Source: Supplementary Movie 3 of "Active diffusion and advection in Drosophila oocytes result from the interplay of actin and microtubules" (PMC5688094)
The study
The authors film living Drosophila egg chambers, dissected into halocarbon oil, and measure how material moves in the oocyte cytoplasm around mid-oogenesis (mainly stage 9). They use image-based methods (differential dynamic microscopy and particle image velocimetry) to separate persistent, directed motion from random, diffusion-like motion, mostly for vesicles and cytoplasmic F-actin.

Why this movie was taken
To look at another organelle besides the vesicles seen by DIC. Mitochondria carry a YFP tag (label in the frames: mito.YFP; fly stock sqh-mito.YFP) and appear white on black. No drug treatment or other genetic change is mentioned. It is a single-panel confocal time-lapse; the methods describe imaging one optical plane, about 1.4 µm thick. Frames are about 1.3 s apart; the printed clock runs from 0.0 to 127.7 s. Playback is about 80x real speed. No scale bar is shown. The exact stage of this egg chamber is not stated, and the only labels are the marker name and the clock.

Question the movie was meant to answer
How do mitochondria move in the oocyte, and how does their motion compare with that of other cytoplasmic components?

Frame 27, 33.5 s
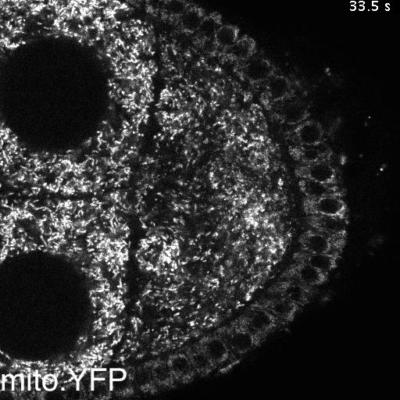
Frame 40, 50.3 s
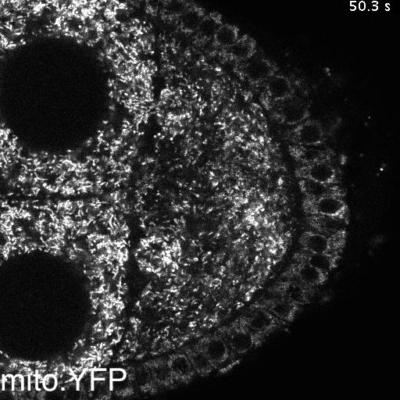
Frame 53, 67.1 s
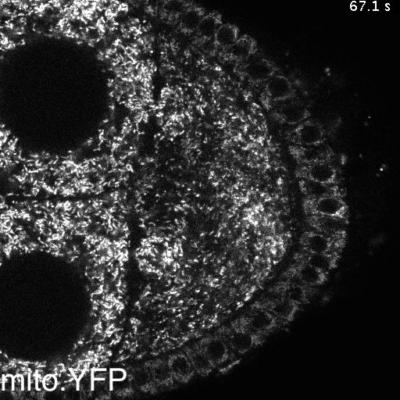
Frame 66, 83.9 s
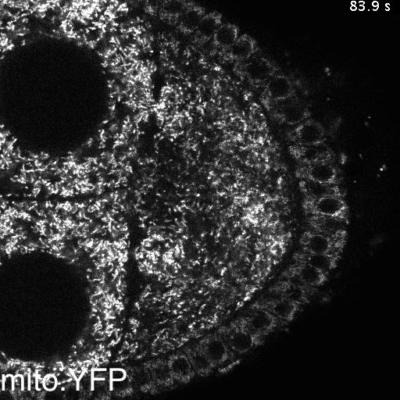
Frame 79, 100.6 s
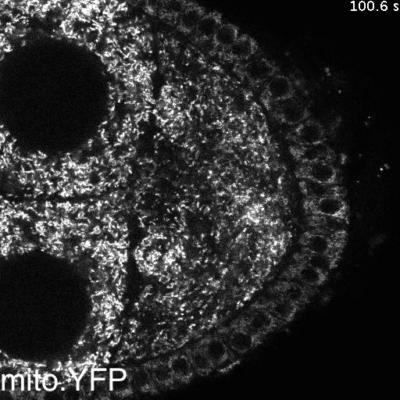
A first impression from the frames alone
Mitochondria are delivered through the candidate ring canal in packets separated by mitochondria-poor stretches. Seen: the throat is sparse near 34 s. It is bridged by a file of rods from about 50-67 s, feeds a dense clump by 84 s, and streams inward around 100 s. By 117 s it is sparse again with a hollow behind it, and rods are crossing once more at the end. Remaining rods still move toward the oocyte during sparse phases. Known: one-way mitochondrial transport through ring canals, reported as bulk cytoplasm moved by dynein-driven microtubule gliding. Inference: the flow may stay steady while its organelle content varies. Delivery would then depend on what the nurse cytoplasm brings to the mouth, or on temporary jamming of rods in the throat. Two sparse phases do not establish a period.

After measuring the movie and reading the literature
Patchy, uneven flow of mitochondria into the oocyte
In one thin slice through one fly egg chamber, mitochondria enter the oocyte through one gap in the cell border in two sparse and about two dense stretches within 128 s, which passing uneven cytoplasm could produce by itself, and the flow also changes speed and stops once for about 8 s.

The decisive tests, z-stacks with a second tracer and a canal label, cannot be run here. Everything below concerns one gap in one egg chamber in one plane.

At mid-oogenesis the fly oocyte takes in nurse-cell cytoplasm through ring canals. This movie shows a likely canal: streaks converge on a gap in the border and fan out in the oocyte. Its identity is inferred.

The described variation is there. Throat signal falls to about 8 units at 32 s, climbs to about 118 at 77 s, and drops to about 33 at 117 s: 2 sparse episodes and 3 dense ones, one marginal. In all 26 sparse frames motion is still toward the oocyte. Drift, bleaching and repeated frames do not explain it.

No special packaging is needed. Same-size boxes across upstream nurse cytoplasm vary with a CV of 0.43-0.51, and the throat over time with 0.45. Only 0-4 resolved spots are in view. But this shows sufficiency, not cause. The lag tests that would trace the patches failed to reach significance: mouth to throat p = 0.40, throat to oocyte p = 0.15 despite r = 0.83. The throat is also more variable than 94% of fixed boxes, though faster flow accounts for some of that. The slice is 1.39 um thick against a canal of about 6.5 um, so total delivery could be constant.

Flow is not steady. Speed is about 0.34 px/s at 25-45 s, near zero at 66-76 s, and about 0.53 px/s after 82 s; window correlation agrees. Density and speed are uncorrelated, so pulsed flow alone fails too.

One stall, at 67-74 s, looks like a brief jam: the mouth fills, the throat stops, then a clump enters and flow speeds up. Against that, 2 of 3 dense episodes did not stop, dense frames are faster than sparse ones by median (0.43 against 0.24 px/s), and the coincidence with high density has p = 0.09. A change in driving force would look the same.

The paper uses this movie for average motility in the oocyte; none of its five figures shows canal flow, nor do the supplements. Lu et al. 2022 report bulk mitochondrial passage through these canals. What remains new is one density-and-speed trace. Three other movies could not test it. I rate it a minor detail of known transport.

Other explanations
1. Optical-plane sampling: mitochondria shift lanes or leave the 1.39 um slice while whole-canal flux is constant. FOR: a stage 9 canal is about 6.5 um wide; lanes shift in y; the local wall moves up to 2 px. AGAINST: the first sparse phase is dark, not blurred (median 6 above wall); the sharpness test is weak, and the 117 s phase keeps a dim signal (26). Needs z-stacks. About 25% as sole cause.
2. Jam and release. FOR: mouth density rises 80 to about 112 by 71 s and falls to about 67 by 97 s; the throat stalls at 67-74 s while near its densest, then reaches 0.5-0.6 px/s; oocyte-side density peaks near 87 s. No matching motion in wall, follicle cells or lower plume. AGAINST: 1 stall; 2 of 3 dense episodes show no stall, and the median speed in dense frames is 0.43 px/s against 0.24 in sparse frames, the opposite of simple crowding; stall-density coincidence p = 0.09 by circular shift; r about 0; brief minima near zero also occur in other moving boxes, most of them in the same jet. A change in drive would look the same. About 15% as cause of the alternation.
3. Pulsed flow with constant content: 117 s is sparse and fast, r about 0. About 5%.
4. Bleaching, sample drift, spliced frames: rejected.

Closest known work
PMC8896832 (Lu et al., eLife 2022; opened by keyword passages; figures and videos could not be viewed). Same: bulk one-way passage of mitochondria through nurse cell-oocyte ring canals at stage 9 (117.6 +/- 5.7 nm/s, N = 147), with Golgi units at similar speed and microtubules at about 140 nm/s, dynein-dependent; kymographs through canals are shown, so uneven density may be visible there. Different: the passages read give average speeds, not density over time, stalls, or speed against density. What is left as new is only a separate density and speed trace for one candidate canal, including one stall.
PMC6403103 (not opened; abstract only): cytoophidia pass ring canals; another cargo.
PMC13622435 (not opened; abstract only): streaming inside the oocyte.
PMC6035199, PMC4916426, PMC7870973 (not opened): clogging in physical constrictions; analogies only. No more than the openly licensed literature was searched.

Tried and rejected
Steady flow with varying content only: speed goes from about zero to 0.6 px/s. Pulsed flow only: r about 0. Crowding generally slows flow: dense frames are faster by median (0.43 against 0.24 px/s). Tracing gaps from mouth to throat: not significant, p 0.35-0.40; advection downstream also not significant, p 0.15-0.17. Stall tied to density peak: p 0.09. Sharpness as a focus check: kept only as weak evidence. Drift, repeated frames, saturation, bleaching excluded. Whole-tissue motion at the stall: none matching. Periodicity not claimed with 2 sparse episodes. Micron speeds not claimed: no scale bar. Coarse whole-field PIV gave weak vectors outside the jet and was not used for speeds.

